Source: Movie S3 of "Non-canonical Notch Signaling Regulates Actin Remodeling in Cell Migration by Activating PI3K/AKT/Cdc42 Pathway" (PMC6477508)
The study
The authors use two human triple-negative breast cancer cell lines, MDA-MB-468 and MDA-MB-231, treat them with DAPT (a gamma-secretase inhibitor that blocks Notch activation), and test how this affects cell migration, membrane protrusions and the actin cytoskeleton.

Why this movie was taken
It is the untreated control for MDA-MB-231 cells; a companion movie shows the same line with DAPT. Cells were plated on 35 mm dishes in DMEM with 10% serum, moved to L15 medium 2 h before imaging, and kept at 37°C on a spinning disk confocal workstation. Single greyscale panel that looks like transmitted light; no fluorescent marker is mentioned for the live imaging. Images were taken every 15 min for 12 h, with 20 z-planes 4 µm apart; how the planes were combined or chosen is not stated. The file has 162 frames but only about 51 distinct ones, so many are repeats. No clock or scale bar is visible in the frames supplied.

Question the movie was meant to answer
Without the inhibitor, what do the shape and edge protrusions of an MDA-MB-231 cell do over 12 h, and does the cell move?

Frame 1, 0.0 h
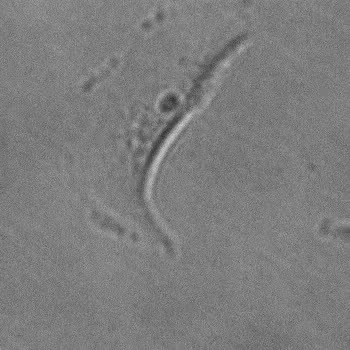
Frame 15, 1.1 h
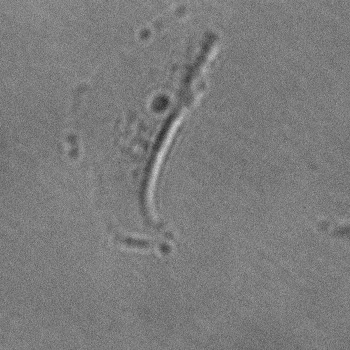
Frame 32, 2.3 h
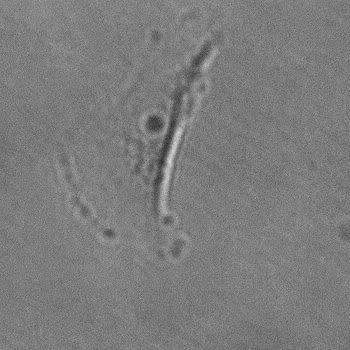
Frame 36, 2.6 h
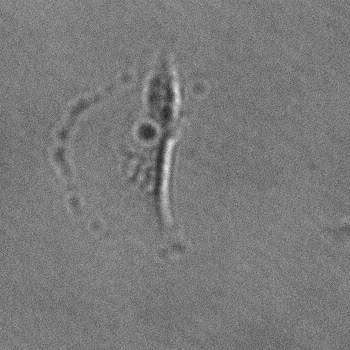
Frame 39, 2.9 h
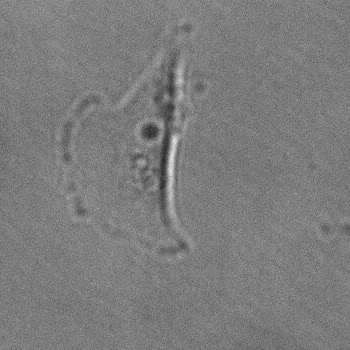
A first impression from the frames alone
The trailing-looking margin goes from concave to straight to locally convex. Seen: the margin is a deep inward arc at 0.0 h, nearly straight by about 3 h, and bulges slightly outward beside the upper cell body by 4.5-5.4 h. Established: a contractile edge cable hanging between two adhesions should bow inward. Inference: lower cable tension could flatten the arc but cannot alone make it convex. Something must push outward or hold the middle, such as a stiff nucleus, cytoplasmic pressure or a new adhesion there. The cell may therefore have lost its original rear-like edge gradually, hours before the visible collapse of the lower end.

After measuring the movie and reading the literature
Curved cell edge straightens, then bends around body
In one crawling breast-cancer cell, one side goes from a deep inward curve to almost straight in about three hours and then bends slightly outward beside the thick cell body, much as the edge of a second, drug-treated cell does beside its nucleus.

First the limits: this is one edge of one unlabelled cell, the full sequence is in none of the three other movies, and no test here can show what bends the edge.

The cell starts as a fan: a broad ruffling front on the left and a long smooth edge on the right, which looks like a contractile rear or side. The field does not drift, and most frames are repeats.

The main trend is real. The lower arc's inward depth falls from about 30 px to under 3 px by 2.8 h, and the edge stays straight for about an hour, with 2-4° of turning beside the body against 1-2° for a synthetic straight rim. An outward bend of 7-12° is there from 4.1 h and reaches 17° at 5.4 h; it stays above 5°, though weakly at the end, in all 32 time points to 12 h.

Three details change the story. The outline already had a larger outward shoulder beside the body at the start, in a pale fringe outside the main dark line. The upper part did not change gradually: the rim jumped about 30 px in one 15-min step (2.3-2.6 h) and a bead stayed behind on the dish, as if a stuck strip let go (inference). And the lower arc straightened by moving outward about 27 px.

Does the body bend the edge? From 5.4 to 9.1 h the bend lies next to the dark sphere in 16 of 16 time points, and the two move together step by step (rho 0.65, p=0.008). One fixed adhesion cannot explain a 46-px move. But at 4.1-5.4 h the test is inconclusive (p=0.055, no co-movement), and after 9.3 h the bend lies 23-30 px away in 9 of 11 time points, no better than chance. In the DAPT movie one margin bends 5-19° beside the nucleus in 8 of 8 usable traces; its opposite margin does so in 2 of 5. Contact with the body is the simplest reading for the middle of the movie. A corner made by the two poles swinging, or an overhang, may contribute.

The first reader's physics needs a correction: arc radius is line tension over surface tension (PMC8391736), so losing cable tension deepens an arc. That tension alone cannot make an outward bend still holds. Loss of rear identity is untested.

Figure 6A prints this cell without comment on the edge; Figures 1, 7 and S1 do not show it. Concave arcs are known, and bulging beside nuclei is ordinary in spindle cells (general knowledge). Interest is low.

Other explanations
1. Upper pole re-extends up and right and the lower flank swings left, leaving a corner between two straight spans (about 40% that it contributes; compatible with the best explanation). For: at 3.6-5.4 h rim x at y=75 goes 181 to 188 while at y=195 it goes 178 to 155; the bend separates from the sphere after 9.3 h. Against: a corner in a tense edge still needs support. Not excluded.
2. Overhang/projection (about 35% that it contributes): only the raised body bulges. For: transmitted light, double contour at 0-2.3 h, z-plane choice not stated. Against: single sharp rim after 2.6 h. The first reader's refuting test (3D membrane imaging) cannot be run here.
3. A new adhesion holds the middle (about 20% for 4.1-5.1 h). For: the bend stays at y 120-138 (SD 5.7 px) and does not follow the sphere then. Against: from 5.4 to 7.4 h it moves from (180,135) to (215,105), about 46 px, impossible for one fixed adhesion. The earlier 0-2.3 h shoulder may have been pinned.
4. Pressure or bleb (<5%): lasts hours, no rounded herniation; 15-min sampling limits this.
5. Drift, focus, splice or tracing artefact (<3% for the main trend): checks.

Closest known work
Nearest opened: PMC8391736 (passages). U2OS cells on micropatterns form inward circular actin arcs, R = line tension / surface tension, R rises with spanning distance; myosin IIB-knockout cells mix bent and almost straight arcs. Same: inward and near-straight edges. Differs: labelled, patterned cells. Left as new: only the time course of one edge in one unlabelled cell.
PMC10482382 (opened in passages): actin cables at concave and focal adhesions at convex fronts of MDCK colonies. Same: link of edge curvature to machinery. Differs: multicellular fronts.
PMC7153896 (abstract only): repolarisation on microlanes; no edge curvature.
PMC9376816 (abstract only): nuclei dent around obstacles like drops; not a cell's own edge.
No paper found tracks this sequence; the search covered titles and abstracts only.

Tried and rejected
Drift, focus change, repeated frames: rejected. Straight-rim noise null: about 2° at most. First trace gave false kinks (frames 25, 66) and was redone with way-points. Automatic sphere tracking failed at frames 36, 62 and 113 and in part of the run; a check replaces these with short searches around checked seeds. A check's late correlation (rho 0.31, p=0.12) is superseded. Late traces with 15-35° at y>170 were end errors, removed in a check. The claim that the bend rides with the body through 12 h was tested and fails after 9.3 h. Full sequence in S4: not found; opposite S4 margin mostly unbent. Eight searches found no paper with this sequence.

